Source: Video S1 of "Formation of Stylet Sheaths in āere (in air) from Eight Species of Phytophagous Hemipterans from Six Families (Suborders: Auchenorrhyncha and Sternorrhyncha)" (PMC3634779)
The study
These insects pierce plants with a thin stylet bundle. In plants, saliva hardens around it as a stylet sheath: a flange on the surface, a narrow neck, then a sheath portion inside the tissue. The authors cage eight species in 'mock feeding chambers', Petri dishes sealed with one stretched membrane, with no plant or diet and only air beyond it, and watch what they do.

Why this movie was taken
It is the Diaphorina citri (Asian citrus psyllid) example. Live colony insects, no stain or fluorescent marker; light microscopy (the paper lists both stereo and inverted microscopes for this video). A red clock, apparently h:min:s, reads 00:00:16 in the first usable frame. The movie is edited: after the live footage come still scanning electron micrographs, and a light micrograph of a specimen isolated from a water-soluble membrane (Solvy), scale bar 20 µm. The stills are not part of the timed sequence.

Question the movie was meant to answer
What does a psyllid do at a membrane with only air behind it, and what, if anything, is left there, with what form and timing?

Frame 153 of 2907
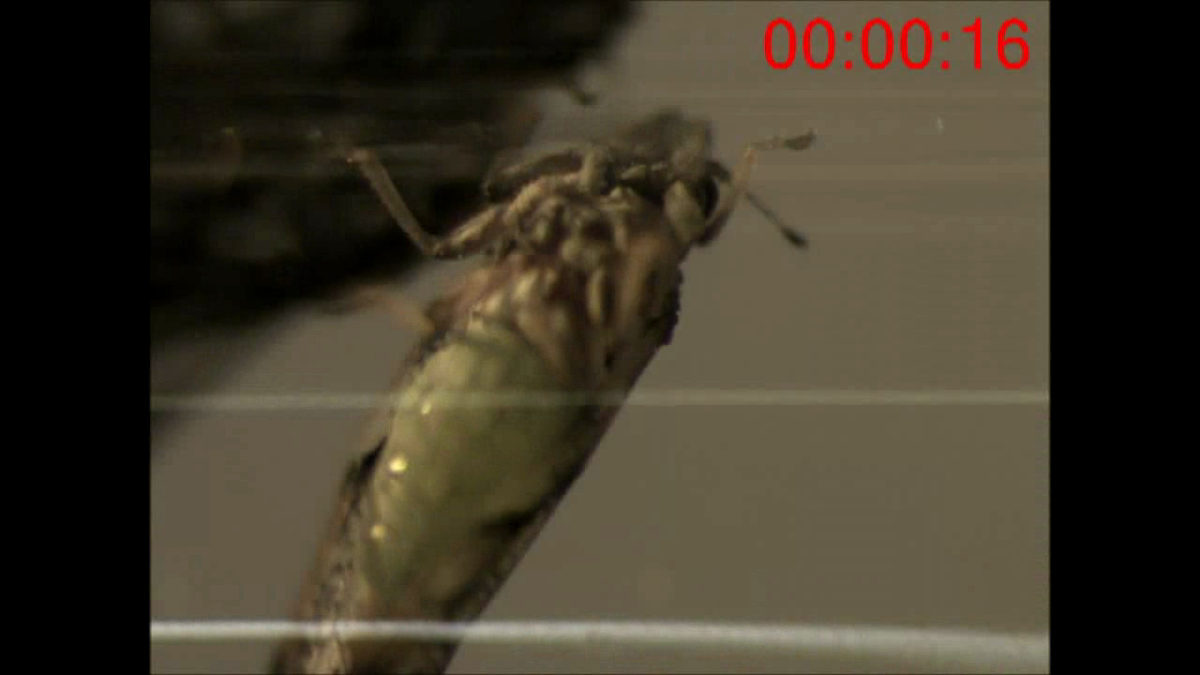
An adult Asian citrus psyllid is standing on the stretched membrane, seen from its underside, and has not visibly begun probing. Its leg tips are splayed as if gripping the film, one clubbed antenna reaches out beside the head, and the folded wings flank a full, greenish abdomen. I can make out neither an exposed stylet nor any deposit, so a probe too fine to resolve here cannot be excluded.

In psyllids generally, the labium is short and emerges between the front legs. It guides a bundle of four stylets: two mandibular stylets outside, and two maxillary stylets interlocked to form a food canal and a salivary canal. On citrus, the insect threads this bundle through the tissue to the phloem while secreting gelling saliva, which sets around the stylets as a sheath. Watery saliva and sap then pass through the open tip.

The chamber removes the plant's cells, sap and wall chemistry, leaving a surface to pierce and air beyond it. If a shaped sheath still forms, surface contact and the insect's own motor and secretory program must be enough to build it. If saliva only spreads or drips, plant tissue probably provides the mould or the setting conditions. This frame is the baseline for that test.

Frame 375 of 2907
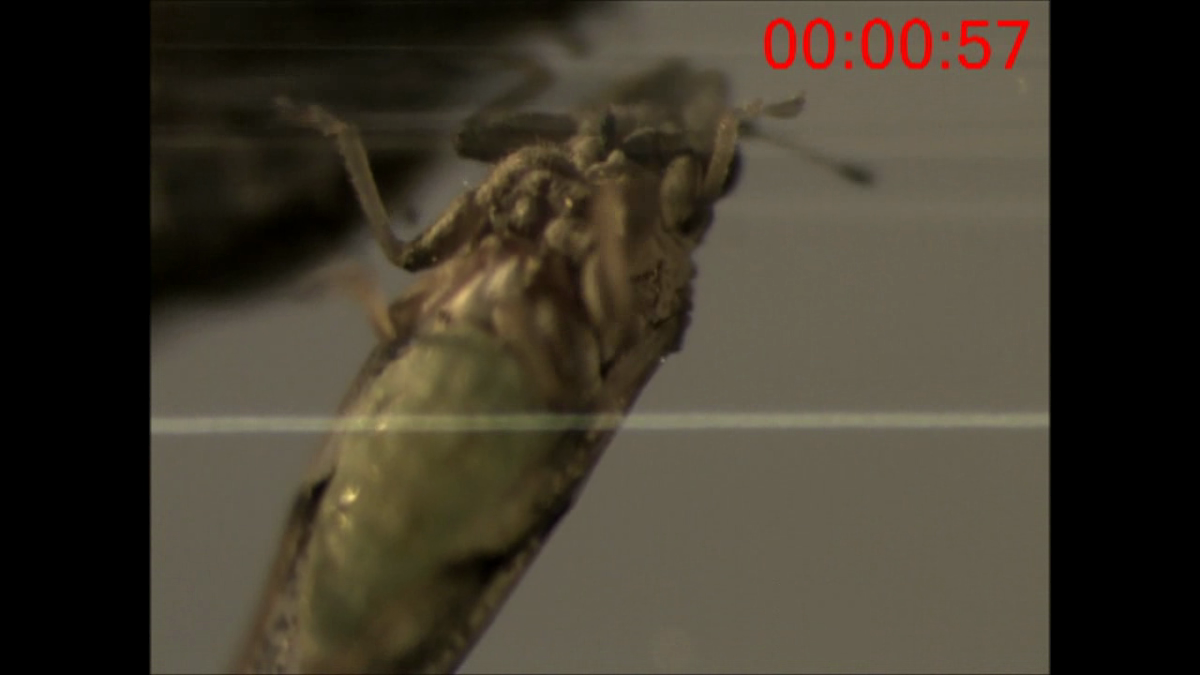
The psyllid lowers its labium to the membrane and settles into a probing stance. Between about 0:19 and 0:21 the dark labial tip, at first half hidden beside a pale column between the front legs, pushes out toward the membrane and then stays there, just as the authors' caption says the labium descends and starts a flange, the salivary collar between labium and surface. At 0:22 a bright spot flashes at the tip for under half a second. It could be the first saliva or a glint from cuticle, so the flange itself still rests on the caption. The feet and body stay put through 24 s, and the insect holds much the same stance at 57 s, after a cut that hides about half a minute.

Holding still probably keeps the labial tip pressed to one spot. In related hemipterans, touch and taste hairs there help the insect accept a site, and gelling saliva often comes out before the stylets go deep. A collar that sets there could brace the fine stylets against slipping or buckling. If the caption is right, membrane contact without plant tissue is enough to trigger this first secretion; nothing yet shows a sheath beyond the membrane.

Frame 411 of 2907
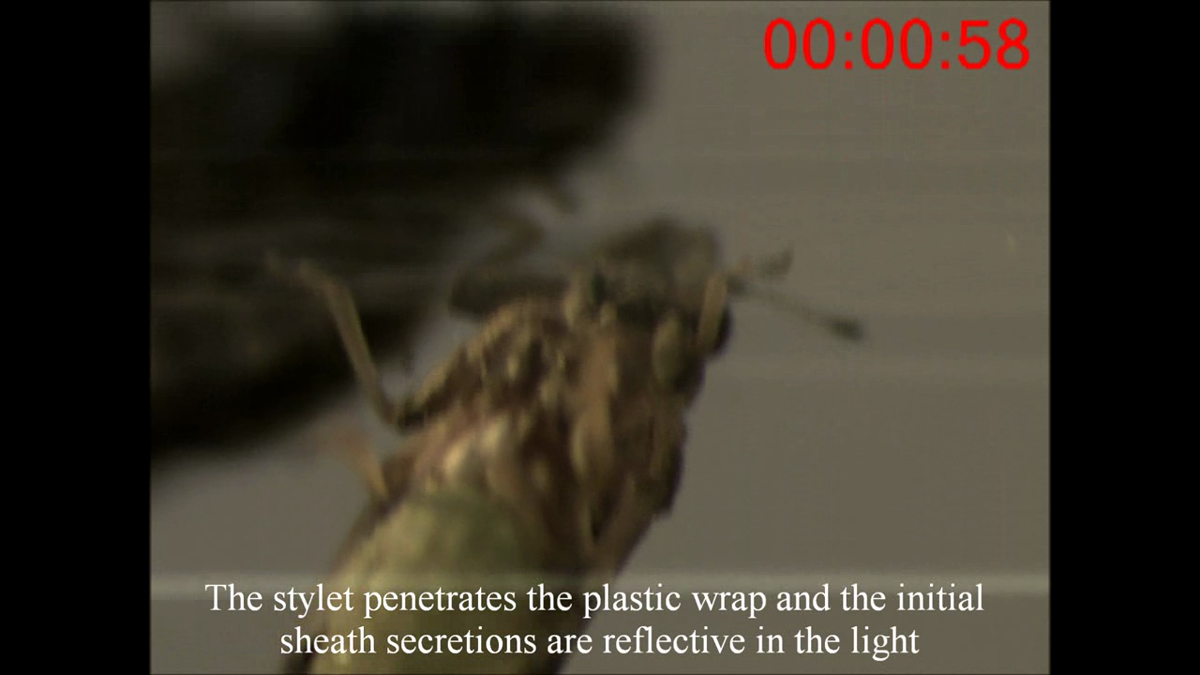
The psyllid is now piercing the membrane and releasing its first sheath saliva on the air side, according to the authors' caption at 58 s. I cannot confirm either step: no stylet or bright deposit is distinguishable around the mouthparts, and the glints on the abdomen are on its cuticle. The insect shows no walking or change of stance. Its legs, antenna and body shift together with the membrane while the focus softens, so the dish or view was moved, probably to find the stylet tip.

In related hemipterans, muscles in the head push the stylets out in small alternating strokes, and a salivary pump drives saliva down their canal. Fresh saliva emerging into air would probably glint because its smooth, wet surface reflects light. If the caption is right, secretion continues past the membrane without plant tissue, roughly 40 s after the captioned labial contact. Whether that saliva holds a shape is still open.

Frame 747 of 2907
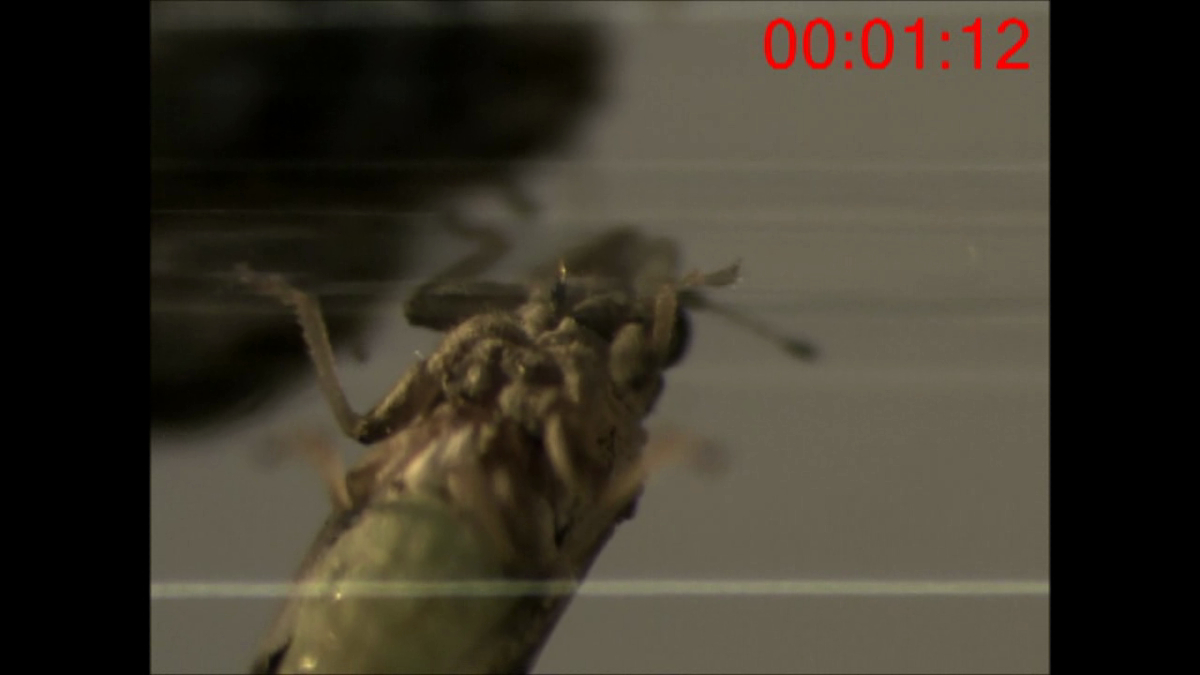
The psyllid is now carrying its probe into the air beyond the membrane, and the probe gets longer. A tiny glint appears at the tip of the dark, pointed labium by about 1:02. By 1:12 it has roughly doubled in projected length, with a fainter part reaching beyond the brightest point while the labium keeps its place. Focus and brightness vary, so brightness alone says nothing about growth, but the outer end moves steadily away from the labium. I cannot separate wet saliva from bare stylet cuticle; stylets coated in fresh saliva fit best with the caption.

The glint stays narrow, with no visible drop or spread along the membrane. That would fit saliva released in small amounts that gels quickly. In aphids, a cysteine-rich sheath protein is a candidate structural component and hardening depends strongly on oxygen, probably through oxidation to disulphide bridges [PMC3462764]. Air would permit this, but the chemistry is untested here.

Between 1:10 and 1:12 one leg, held folded against the thorax, swings outward while the front of the body keeps its stance. The probe continues through this adjustment, which may be bracing.

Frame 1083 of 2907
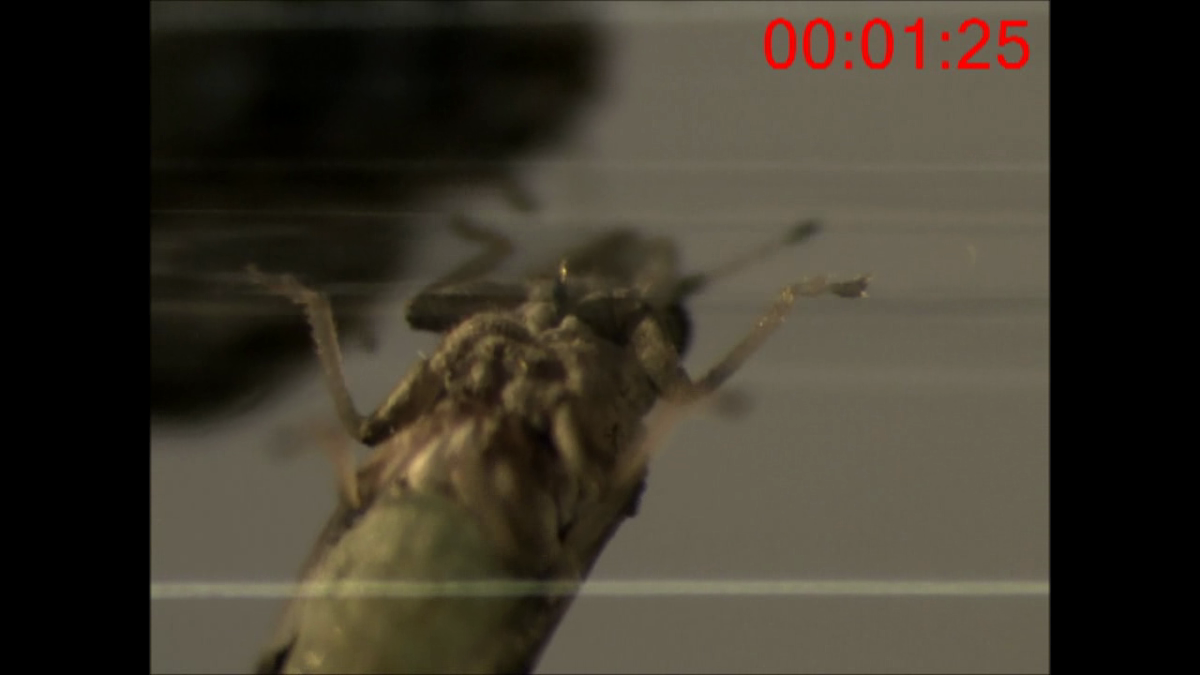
The psyllid is swinging its stylets through the air, as the authors' caption from 1:14 to 1:19 says: the bundle, surrounded by liquid sheath material, waves freely, "presumably in search of nutrients". The outer half of the bright probe leans to one side, straightens and at times leans to the other, changing direction within about 0.2 s and tilting by up to roughly 20°, while its base stays at the labial tip. The swings are widest from about 1:15 to 1:24 and smaller by 1:25. The probe also lengthens by about another third over the interval, with no drop forming.

In related hemipterans, sliding one stylet against its partner bends the tip and steers it through tissue, while taste organs in the head sample ingested fluid. With no tissue resisting and no sap to taste, the same motor program could swing the probe through air. Strokes of protraction alone might also shake it, though the repeated sideways bends favour steering.

Such easy bending means the coating is still liquid or very soft more than 20 s after its captioned release, so my earlier suggestion of rapid gelling needs loosening: a thin film could cling by surface tension and set later. Between 1:21 and 1:23 a leg folded beside the eye extends and the antenna swings, yet the labium stays put, so these adjustments do not end the probe.

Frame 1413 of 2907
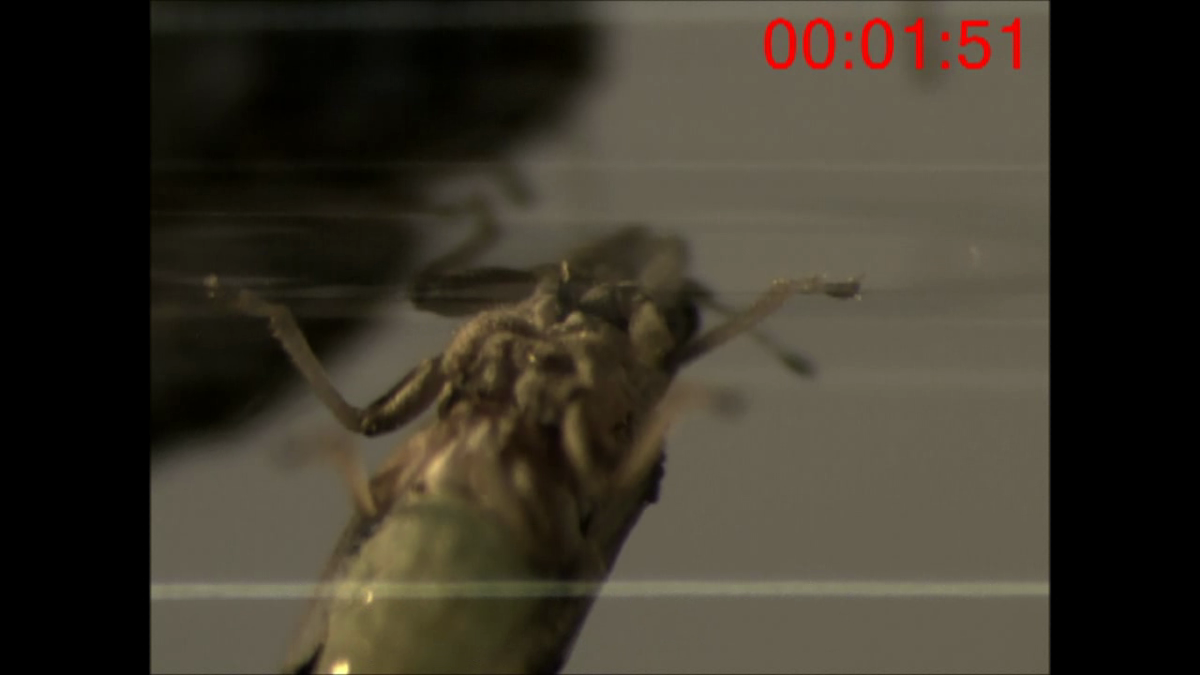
The sheath saliva is probably stiffening around the stylets, because the probe stops waving. The tip still bends at 1:27, and after a cut it bends twice more, at about 1:42 and 1:44, each time springing back to the same straight form. From about 1:45 to 1:51 it stays straight and nearly motionless, with sideways movement several times smaller than during the earlier waving. This matches the authors' caption from 1:45 to 1:49, that lateral movement "now appears to be restricted by changes in the sheath material". The probe no longer lengthens and no drop forms.

By the captions the saliva goes from release to restraining within about 47 s, with no plant tissue to mould it. Cross-linking of sheath proteins in air could do this. Drying, added material or the insect simply making weaker strokes could too, since stillness alone does not measure stiffness. A stiffened sleeve would brace the slender bundle against bending while probably leaving it able to slide lengthwise.

Across the cut, from 1:28 to about 1:42, the abdomen swings sideways and one foot reaches farther out, yet the mouthparts barely move. The psyllid has apparently pivoted about its probing site, which fits labial contact or a set flange holding it there.

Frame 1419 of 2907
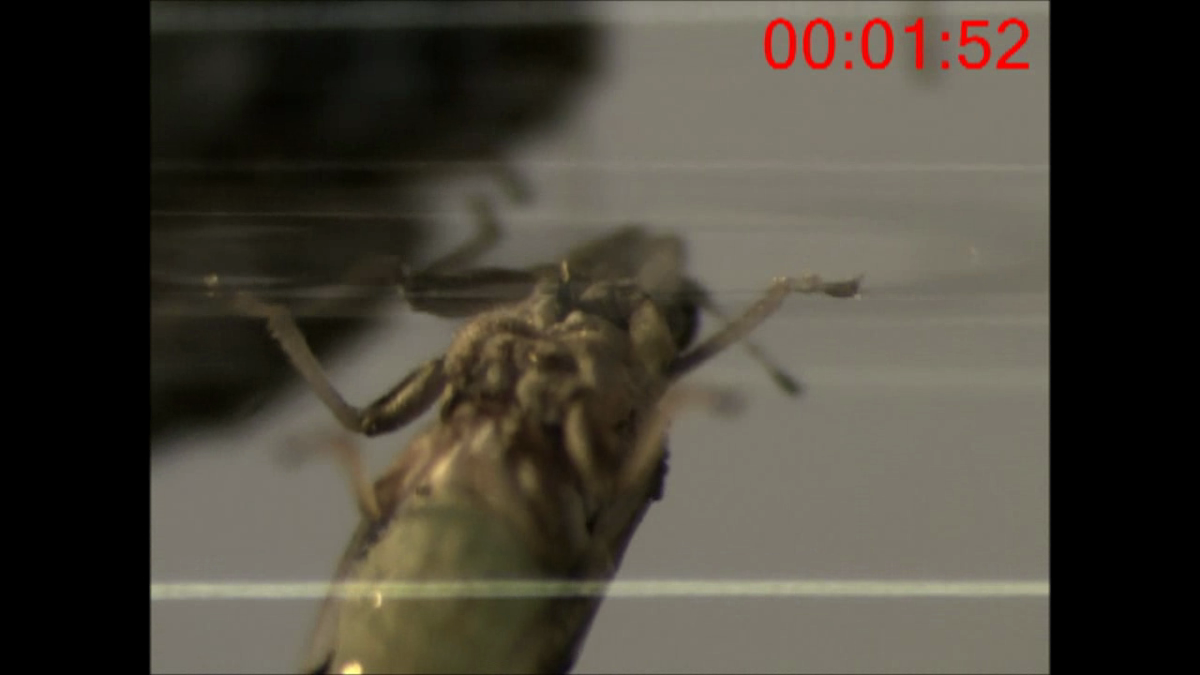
The psyllid is still holding its probe in place, with no resolvable advance of the stylets or new saliva, but only about a quarter of a second passes. The bright probe keeps its straight form and position beyond the labial tip. The overall lighting or exposure rises here, so brightness cannot be used to judge secretion or setting.

The antenna dips while the outstretched foot and the abdomen keep their places, so this is probably antennal sensing and not a change of stance. So short a stillness adds little: it agrees with the stiffened sheath inferred from the end of the waving, but cannot separate a set flange from simple muscular pressing at the labial tip.

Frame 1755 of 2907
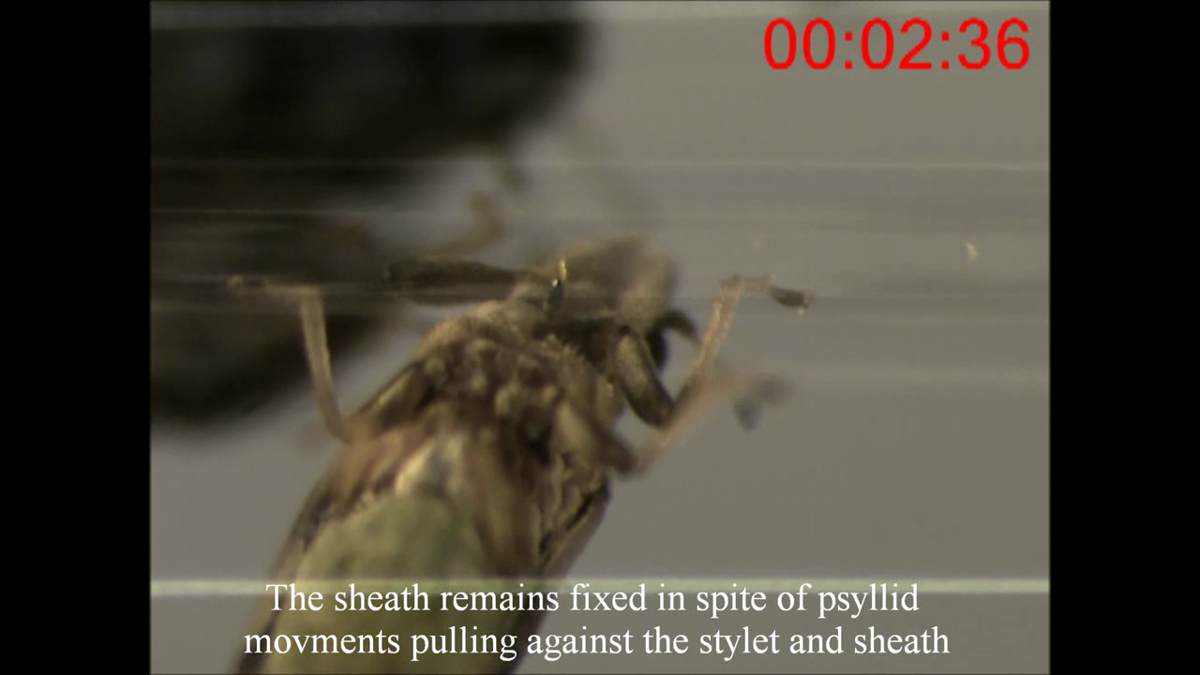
Another insect, probably a second psyllid, blunders into the probing psyllid, and its site holds. At 1:53-1:54 the intruder walks across the membrane up to its head and forelegs. The probing psyllid shifts its thorax backward by about the full visible length of its probe, lifts a leg and flares its wings, as if startled or about to jump, yet the bright probe hardly moves and the insect stays attached.

After a cut to 2:25 the intruder is gone. From 2:27 to 2:36 the psyllid pulls and twists against the site: the thorax moves away about five times farther than the probe does, and the labium between them becomes more exposed. The leg beside the eye sweeps out and folds back again and again, at least nine times from 2:29, with the antenna flicking among the strokes.

This strengthens the case for an attachment over simple muscular pressing, since the body is moving away from the tip. A set flange gripping the membrane, with stiffened sheath around the stylets beyond it, could work like a rivet; that matches the authors' caption that the sheath "remains fixed". The probe also stays straight, where earlier it bent freely. But the stylets alone could catch in the membrane, and a flexing labium could absorb part of the movement. The psyllid may be testing its hold, repositioning or starting to withdraw, but it has not visibly detached.

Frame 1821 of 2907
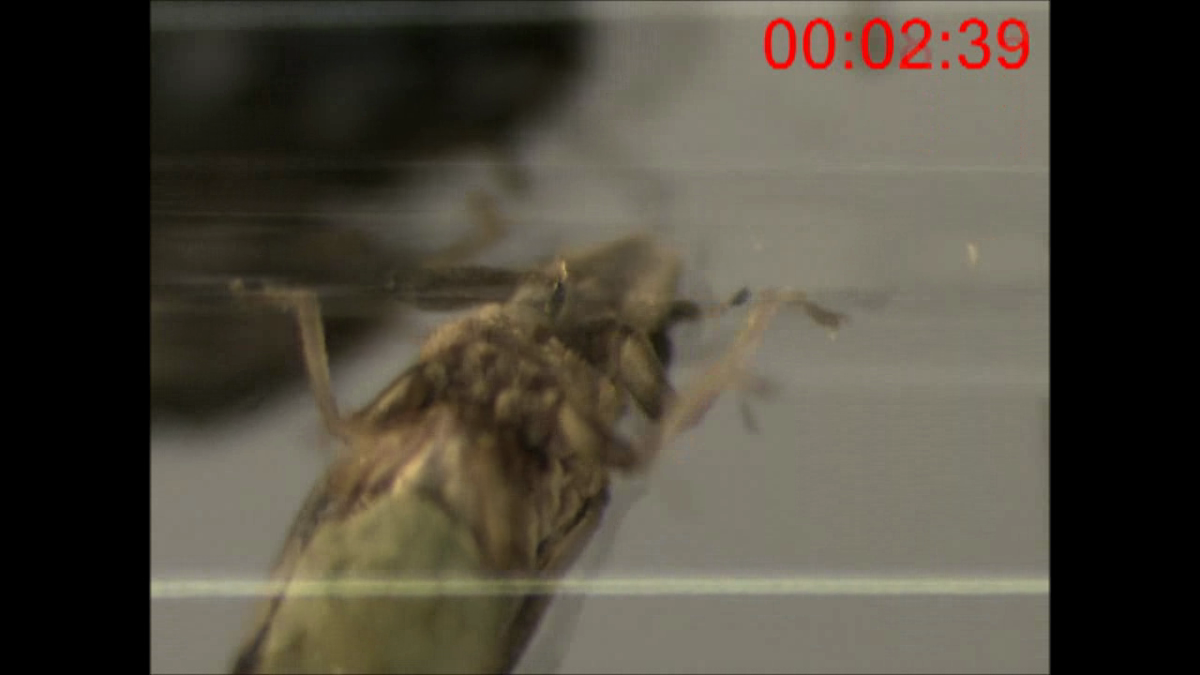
The psyllid is still held at its probing site while it keeps up the quick strokes of the leg beside its eye. Between 2:36 and 2:38 that leg sweeps away at least four more times, at least once fully extended backward, and is folded forward again within a fraction of a second. The antenna moves with it, its dark club often lying close to the leg between strokes. Meanwhile the opposite foot stays planted, and the bright probe keeps its place and length.

The strokes could be attempts to regain a foothold, pushes against the anchored probe, or grooming of the antenna; their regular repetition and the closeness of the antenna make grooming plausible. They are not steps away, because the thorax and abdomen barely shift. This makes it a weaker test of the attachment than the earlier pulling: the tip stays fixed, but little body movement visibly loads it.

No withdrawal or added saliva is resolvable. The faint doubled outlines at 2:39 are probably a dissolve into the next shot, not movement by the insect.

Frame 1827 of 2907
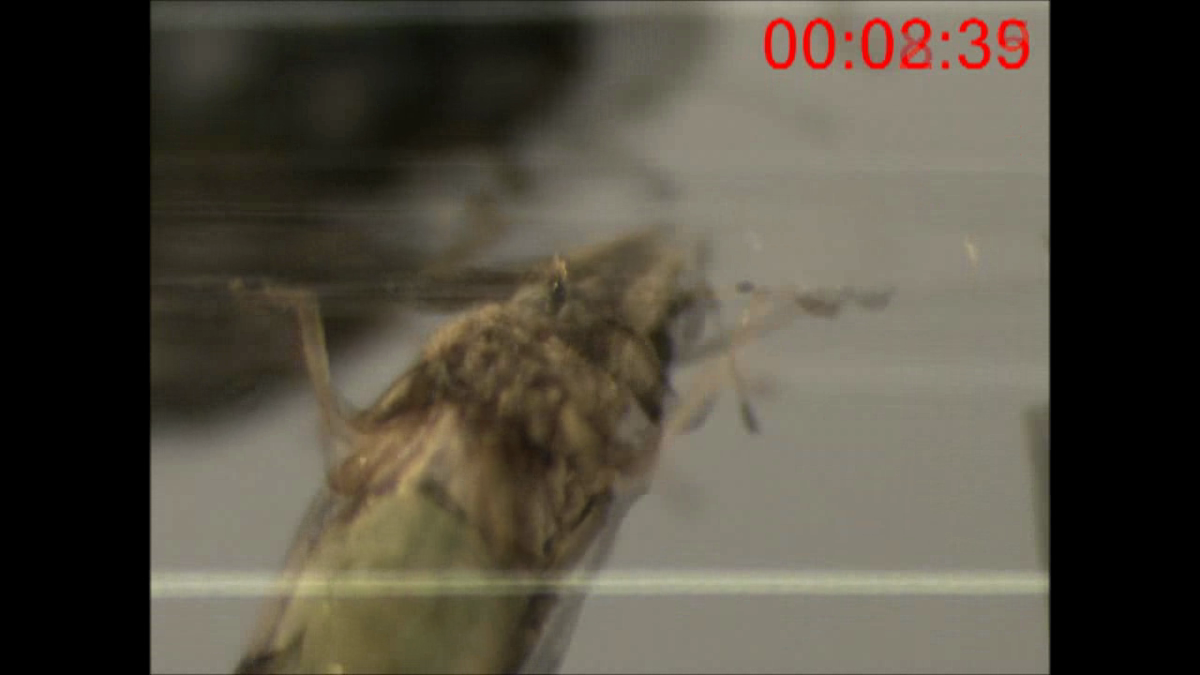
The psyllid does nothing that can be timed here, because this is a dissolve between two moments, as the doubled outlines at 2:39 suggested. The overlapping clocks do not yet give a readable time for the incoming shot. The apparent extra feet, wing edge and shifted abdomen are therefore two postures superimposed, not a rapid movement.

The blend still offers a rough comparison across the cut. The legs on one side and the abdomen appear doubled, while the dark mouthpart tip stays nearly single and the opposite foot and marks on the membrane almost coincide. The insect has probably shifted its body again around the same probing site, which fits the attachment inferred from the earlier pulling. The outgoing image still dominates, though, so this needs confirmation once the new shot is clear.

The glint looks slightly broader and split, but superimposition could produce that, so it is not evidence of new saliva or sheath growth.

